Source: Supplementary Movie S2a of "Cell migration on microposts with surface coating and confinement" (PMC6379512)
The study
The authors make arrays of tiny silicone (PDMS) posts, vary the fibronectin coating, the post spacing and the height of an added cover, and film how MC3T3-E1 osteoblastic cells move on them.

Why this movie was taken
It is one of two movies of covered platforms. Here the cover is 20 µm above the posts; the companion movie uses 10 µm. Fibronectin coats all surfaces. The posts, seen from above as a regular hexagonal array of dark spots, are 3 µm in diameter, about 13 µm tall and, according to the matching figure, 5 µm apart edge to edge. Single greyscale bright-field view, no fluorescent marker. The blue line appears to be a cell track drawn by manual tracking in ImageJ. The methods give one image per minute for 6 h, but the file has 57 frames, so the real time per frame is uncertain. No clock or scale bar is visible in the frames seen.

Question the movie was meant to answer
How do the shape, path and speed of a cell behave on a post array with a cover 20 µm above it?

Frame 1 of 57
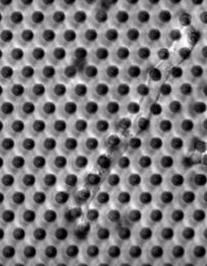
MC3T3-E1 cells, an osteoblast precursor line from mouse, are crawling here on fibronectin-coated silicone posts. Their integrins grip fibronectin and gather into adhesions linked to actin. Actin polymerisation pushes the front outward, while myosin II pulls against the adhesions and must free the rear before the body can advance. Posts break the adhesive surface into 3 µm islands with 5 µm gaps, so a cell has to bridge from top to top or reach down between them. The coated cover adds a possible ceiling, but 20 µm is more than a spread cell's usual thickness, so it may leave migration largely free. The movie tests whether shape, path and speed bear this out.

At the start, cell material forms a narrow, slanting band roughly 90 µm long by the post spacing, crossing about a dozen rows. It is probably one strongly polarised cell, although a constriction near the middle leaves two cells end to end possible. Its straight, taut-looking edges run between posts, suggesting contractile tension held at discrete anchor points. Posts along it look smeared or overlaid, especially at the lower end, consistent with cell material on their tops or slight bending. Another cell reaches in from the right side. One still frame cannot reveal which end leads.

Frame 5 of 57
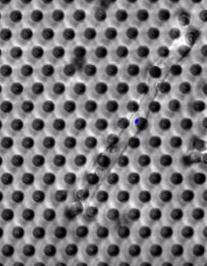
The cell has let go of its lowest foothold while its body stays anchored. The lowermost post, dark and smeared at the start, begins to clear by the next frame and then looks clean, so this end has drawn back by about one row. Integrin adhesions there probably failed under myosin II tension, or a protrusion failed to stabilise. The end is not simply withdrawing: a neighbouring post one row up gains an overlaid look, suggesting that cell material has shifted sideways onto it.

Near the midpoint, granular material clears from one post and taut edges now run on past the former constriction, making a single cell more likely than two end to end. That could reflect contraction straightening the edge between remaining anchors. The opposite end keeps its posts without a clear advance, and the tracked point near the middle hardly moves. Releasing one end has therefore not yet produced net migration, and the leading end remains undecided.

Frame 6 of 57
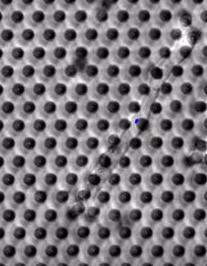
The cell holds its footholds over this interval, with no new release at the lower end and no clear advance at the upper one. The whole post array and the cell shift together by well under one post spacing, which is stage drift rather than migration. Relative to the posts, the lower end still covers the same cluster of smeared posts, and the taut edges still run between the same anchors, so the earlier loss of one foothold has not spread into a wider retraction.

Fine granular texture becomes a little plainer between two posts in the lower half of the body. This may be cytoplasm or membrane rearranging between anchors, but a small focus change could also produce it. Probably myosin II tension is for now balanced by the remaining integrin adhesions, leaving the cell stretched with neither end clearly leading.

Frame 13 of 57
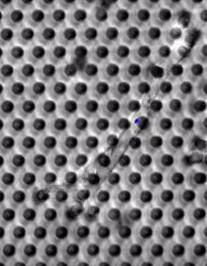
The cell now invests in its lower end, throwing a protrusion sideways there while its upper process thins. The protrusion appears early, darkening two posts along the row within one or two frames, about 16 µm out. Actin polymerisation probably drove it across the gaps. By the end the nearer post is clear, while the farther one stays overlaid and joined to the body by thin strands, as expected if new integrin adhesions hold the tip and contraction gathers the sheet between anchors.

The upper process narrows into a wrinkled, granular strand over the rows above the tracked point and becomes faint against the posts, but it still runs unbroken to the bright mass beyond. That mass stays put and overlies one more post. The unbroken link favours a single long cell whose upper end is the mass, although a neighbour joined to it by a contact cannot be excluded. Thinning without release fits a process drawn out under myosin II tension while its far adhesions hold. The tracked point barely moves, so the body has yet to follow.

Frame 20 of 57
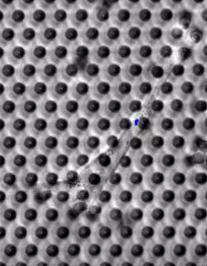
The cell stays stretched between its two ends, with its upper process thinning further as the sideways protrusion consolidates. The process remains one continuous, narrow band from the body to the bright mass, faint by the end, and dark granules along it shift a few micrometres toward the tracked point, so its contents are probably draining into the body. The mass loses its tapered tail and becomes more compact by frames 18–20. A post under its near edge leans about 1 µm toward the body and away from the mass's own centre around frames 17–19. A compact neighbour would pull that post the other way, so the lean suggests myosin II tension carried along the process, as in a single cell.

At the lower end, the sideways protrusion keeps its far foothold, and its upper margin tightens into a straight strand from post to post, reaching the next post outward. Granular material clears from a post in the body and gathers around its neighbour on the protrusion's side, a shift of about 8 µm that suggests cytoplasm or ruffling membrane moving that way. The tracked point shifts by well under one spacing, so opposing adhesions probably balance.

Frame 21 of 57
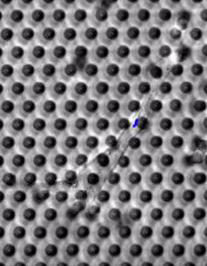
The cell's far upper end releases a foothold: the outermost post of the bright mass, covered by curled material a frame ago, is now clean, while the post below looks more broadly smeared. That post had leaned about 1 µm toward the body earlier and had mostly sprung back just before it cleared, so adhesions on it probably failed under load and contraction drew the membrane onto the remaining anchors.

The upper process is thin and faint, and granular texture at its base gives way to finer, straighter lines, yet it still links the body to the mass. Losing the outermost post while that link persists fits a rear end letting go post by post, though a neighbouring cell in contact remains possible. At the lower end the footholds hold, but granular material around the protrusion-side post becomes sparser, so that gathering was transient. Allowing for drift, the tracked point moves about a micrometre toward the lower end, too little to call migration.

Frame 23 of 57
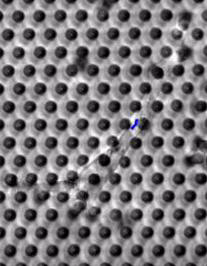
The cell is again investing in its lower end, pushing the sideways protrusion outward while its upper process holds as a thin strand. By the next frame a faint, dark, granular strand runs beyond the protrusion's former far foothold to the next post along that row, and it is still there at the end. The smeared post just below changes too: its blurred material shifts toward the new strand and briefly seems joined to it. Actin polymerisation probably carried membrane across another 5 µm gap, with integrins catching the next fibronectin-coated post, though a lasting adhesion is not yet shown.

Dark granules gather again at the protrusion's base, and the long edge leading there sharpens into a straight line, consistent with myosin II tension between anchors. At the other end the upper strand is faint but unbroken, and the posts it leads to still lean toward the cell, so the rear remains tethered. Corrected for drift, the tracked point moves about 1–2 µm toward the lower end, so any body movement still lags well behind the protrusion.

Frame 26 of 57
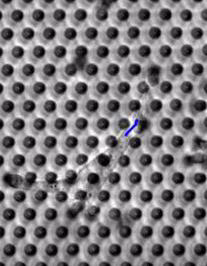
The cell's upper side gives way abruptly and its body begins to move toward the lower end. The bright mass starts to slip at frame 24, when its nearest post clears, and by frame 25 it has left its last upper posts, which spring back about 0.6 µm into register. At the same time a post about three rows nearer stretches into a smear pointing at the cell, joined to it by fine strands. The mass was therefore probably the cell's own tail, drawn in along its process as integrin adhesions failed under myosin II tension, though detachment of a neighbour remains possible.

At the protrusion's tip, the outermost post also becomes drawn out toward the body, while the smeared post below it clears. These inward-pointing smears, and the recovery of the released posts, suggest flexible posts bent by traction, with overlying membrane contributing. The tracked point advances about 3 µm relative to the posts, at least half of it after the release, consistent with rear adhesion having limited migration.

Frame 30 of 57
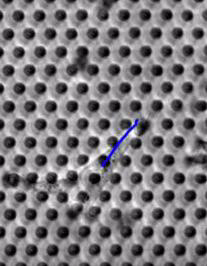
The cell completes its rear release and its body surges toward the lower end. By frame 27 the stretched smear and its strands have gone, leaving that post clean; the remaining rear collects on the post beside the start of the track, which stays dark and drawn toward the body. This stepwise withdrawal strengthens the reading of the lost mass as the cell's own tail.

The tracked point hardly moves at first, then advances about 15 µm overall, fastest between frames 28 and 29. Release before advance suggests that rear adhesions had been restraining the body, and that myosin II could then pull it toward the anchored front. Granules gather around the post it reaches, suggesting cytoplasm moves too, although the straight margin barely shifts. At the front, the footholds hold and the outermost smear becomes more compact, perhaps through easing traction, while granular material spreads along the protrusion's lower margin. The cell is therefore shortening onto existing anchors more than extending.

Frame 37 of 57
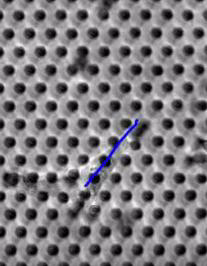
The body keeps moving toward the lower end but then stalls, probably because two front branches and the rear are pulling against one another. The tracked point advances about 10 µm, mostly between frames 31 and 32 and again by frame 35, then stays put. Granular cytoplasm moves in around the next post down, and the straight upper margin softens as the body arrives, as if its bulk were filling a scaffold already set by the front adhesions.

At the rear, the held post smears into a streak pointing at the body, and its lower neighbour leans about 1 µm the same way, so adhesions there still resist. On the front side, the post at the base of the sideways protrusion doubles toward the body, and the lower smear lengthens toward it too. These opposed deflections fit myosin II traction bending posts inward. Granules in the sideways branch shift outward toward its tip while new granular material reaches the lower posts, so neither branch has clearly won.

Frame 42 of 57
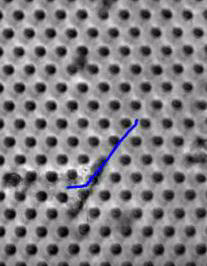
The cell lets go of a lower foothold, then of its rear, and its body turns into the sideways branch, so the contest between the two front branches now tilts that way. The lower branch slips first: its post on the side away from the sideways branch, bent more than 1 µm toward the body, springs back mostly by frame 38 and is clean by frame 39. Between frames 38 and 39 the dark rear streak also leaves its post and reappears about 20 µm nearer the body, as a smear on a post roughly two rows on. The vacated post and its leaning neighbour return to register, strengthening the case that traction had bent them. Integrin adhesions at both sites probably failed under myosin II tension.

The body shortens into a compact, granular mass. The tracked point then advances about 7 µm along the branch, mostly between frames 40 and 41, and nearly stops by frame 42. Again, release comes before advance, but here with a competing front foothold lost as well.

The lower branch persists: its streak stays attached, and from frame 40 thin, straight strands run to a post one row farther. That post darkens and leans about 0.6 µm toward the body, suggesting a new adhesion already under load, which may be helping to stall the turn.

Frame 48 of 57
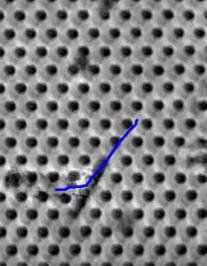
The cell now gives up its newest lower foothold and commits further to the sideways branch. The strands to the outermost lower post fade, and that post, still pale and drawn toward the body through frame 45, eases back from frame 46, looks clean by frame 47 and is in register by frame 48. Its recovery by about 0.6 µm supports my reading that it was bent under load; the young integrin adhesion there probably failed before it could mature.

The body creeps only about 1 µm until frame 45, then moves about 4 µm along the branch in two steps, around the release and again at frame 48. The release may have eased a brake, though timing alone cannot prove it.

Granular cytoplasm gathers around posts along the branch's lower side, one of which leans by about half a micrometre toward the lower branch, as if cell material spanning the two branches pulls on it. The tip keeps its foothold without advancing. The lower and rear streaks also persist, so opposing adhesions probably still slow the turn.

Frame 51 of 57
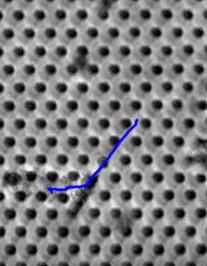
The cell shortens from behind again, but this time the body does not follow. The rear streak, beside the bend in the track, still covers its post in frame 49. By frame 50 it has let go, and its dark material now gathers about one row closer to the body, leaving a clearer, rounder post behind. Integrin adhesions there probably failed under myosin II tension.

The tracked point advanced about 2–3 µm along the sideways branch before this release, then stopped and edged back roughly a micrometre, part of it drift. Release is therefore not always what sets the body moving. The lower streak keeps its foothold and may be the remaining brake.

Granular material clears from one post on the branch's lower side, appears briefly below the margin at frame 50, then shows beside the next post outward by frame 51, suggesting exploratory membrane activity. The tip still holds without advancing.

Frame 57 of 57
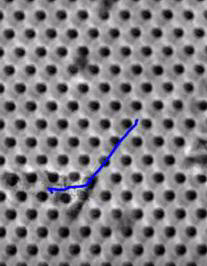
The cell ends the movie stalled, probably because its sideways branch and lower streak still pull against each other. The tracked point stays put, yet the cell remains active. Granular material bridges posts near the tip around frames 52–53, then thins. From about frame 55, more gathers beside the post on the branch's lower side, which still leans about 1 µm out of register, as if traction persists. By frame 57 the tip's broad mass becomes compact, exposing a rounder post; this may be early withdrawal, but one frame cannot show whether adhesion is failing. The lower streak thins around its middle post while keeping its outer foothold, so integrin adhesions there probably still resist.

Overall the body travelled about 42 µm net, with one sharp turn, in bursts often following rear release. Adhesion turnover therefore seems to set its pace. The elongated, post-anchored shape suggests the post array guides migration, but the cover's effect needs comparison with the 10 µm movie.

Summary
An osteoblastic cell moves on this array by holding posts probably through integrin adhesions, extending between them by actin polymerisation, and pulling with myosin II until weaker footholds fail. Until about frame 23 the cell was stretched along the array and barely travelled. It released its lowest foothold by frame 5 and sent out a sideways branch by frame 13, while its upper process thinned to a faint but unbroken strand. The upper end let go of its outermost post by frame 21 and of the rest at frames 24–27; it was probably the cell's own tail, though a detaching neighbour is not excluded. The body then surged, fastest between frames 28 and 29, and stalled by frame 37 between two front branches. Loss of a lower foothold at frames 37–39 and of the rear at frames 38–39 preceded a turn into the sideways branch. Another lower foothold failed around frames 46–48, with a further small advance, but a rear release at frame 50 brought none. The cell ended stalled, about 43 µm from its start. Real times are uncertain.

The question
Partly answered. With the cover at 20 µm, the cell is long and narrow, nearly 90 µm including its upper end (frame 1), then becomes shorter and branched (frames 26–57). Its path has two nearly straight segments joined by one turn of about 45° (frames 42 and 57), and net displacement is over 90% of path length. Speed is intermittent, averaging about 0.8 µm per frame, with surges around frames 27–32 and 38–41. Absolute speed cannot be given without the true interval. The companion 10 µm movie shows a very different track: its cell doubles back repeatedly, covering at least 120 µm in 57 frames but ending only about 25 µm away, if its posts have the same spacing. That fits a cover effect but rests on one cell each, with unknown intervals. In related work with posts on both surfaces, these cells barely adhered to the top at 15 µm separation and moved faster at 10 µm (PMC9061871), so a 20 µm cover is probably little used. This top view cannot show contact; uncovered controls and many cells are needed.

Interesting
First, several rear releases precede advances (frames 24–29 and 38–41), suggesting that adhesion release limits pace. The same cell type between two post arrays built traction while elongated and was fastest when its rear let go (PMC9061871). I am moderately confident; frame 50 is an exception, and at frames 37–39 a front foothold was lost too. Imaging labelled paxillin while cutting the rear, or blocking myosin II with blebbistatin, would test it.

Second, posts lean about 1 µm toward the body and spring back by 0.6–1.3 µm when footholds clear (frames 25, 38–39 and 46–48). They probably report traction, roughly 10 nN per micrometre; 8.84 nN per micrometre was calculated for 3 µm wide silicone posts of 2.5 MPa (PMC9061871), though post height affects this. I am fairly confident about bending, less about force, because overlying membrane can mimic displacement. Fluorescent post tops and measured stiffness would separate these.

Third, both path segments run within about 7° of lattice directions, and the final route follows a branch anchored well before the body turned (frames 13–26 versus 40), once the competing branch had lost a foothold. Early footholds may therefore bias later direction, with the lattice limiting the choices. Confidence is low from one turn. Many tracks on rotated, square and irregular arrays, with actin imaging, would test it.

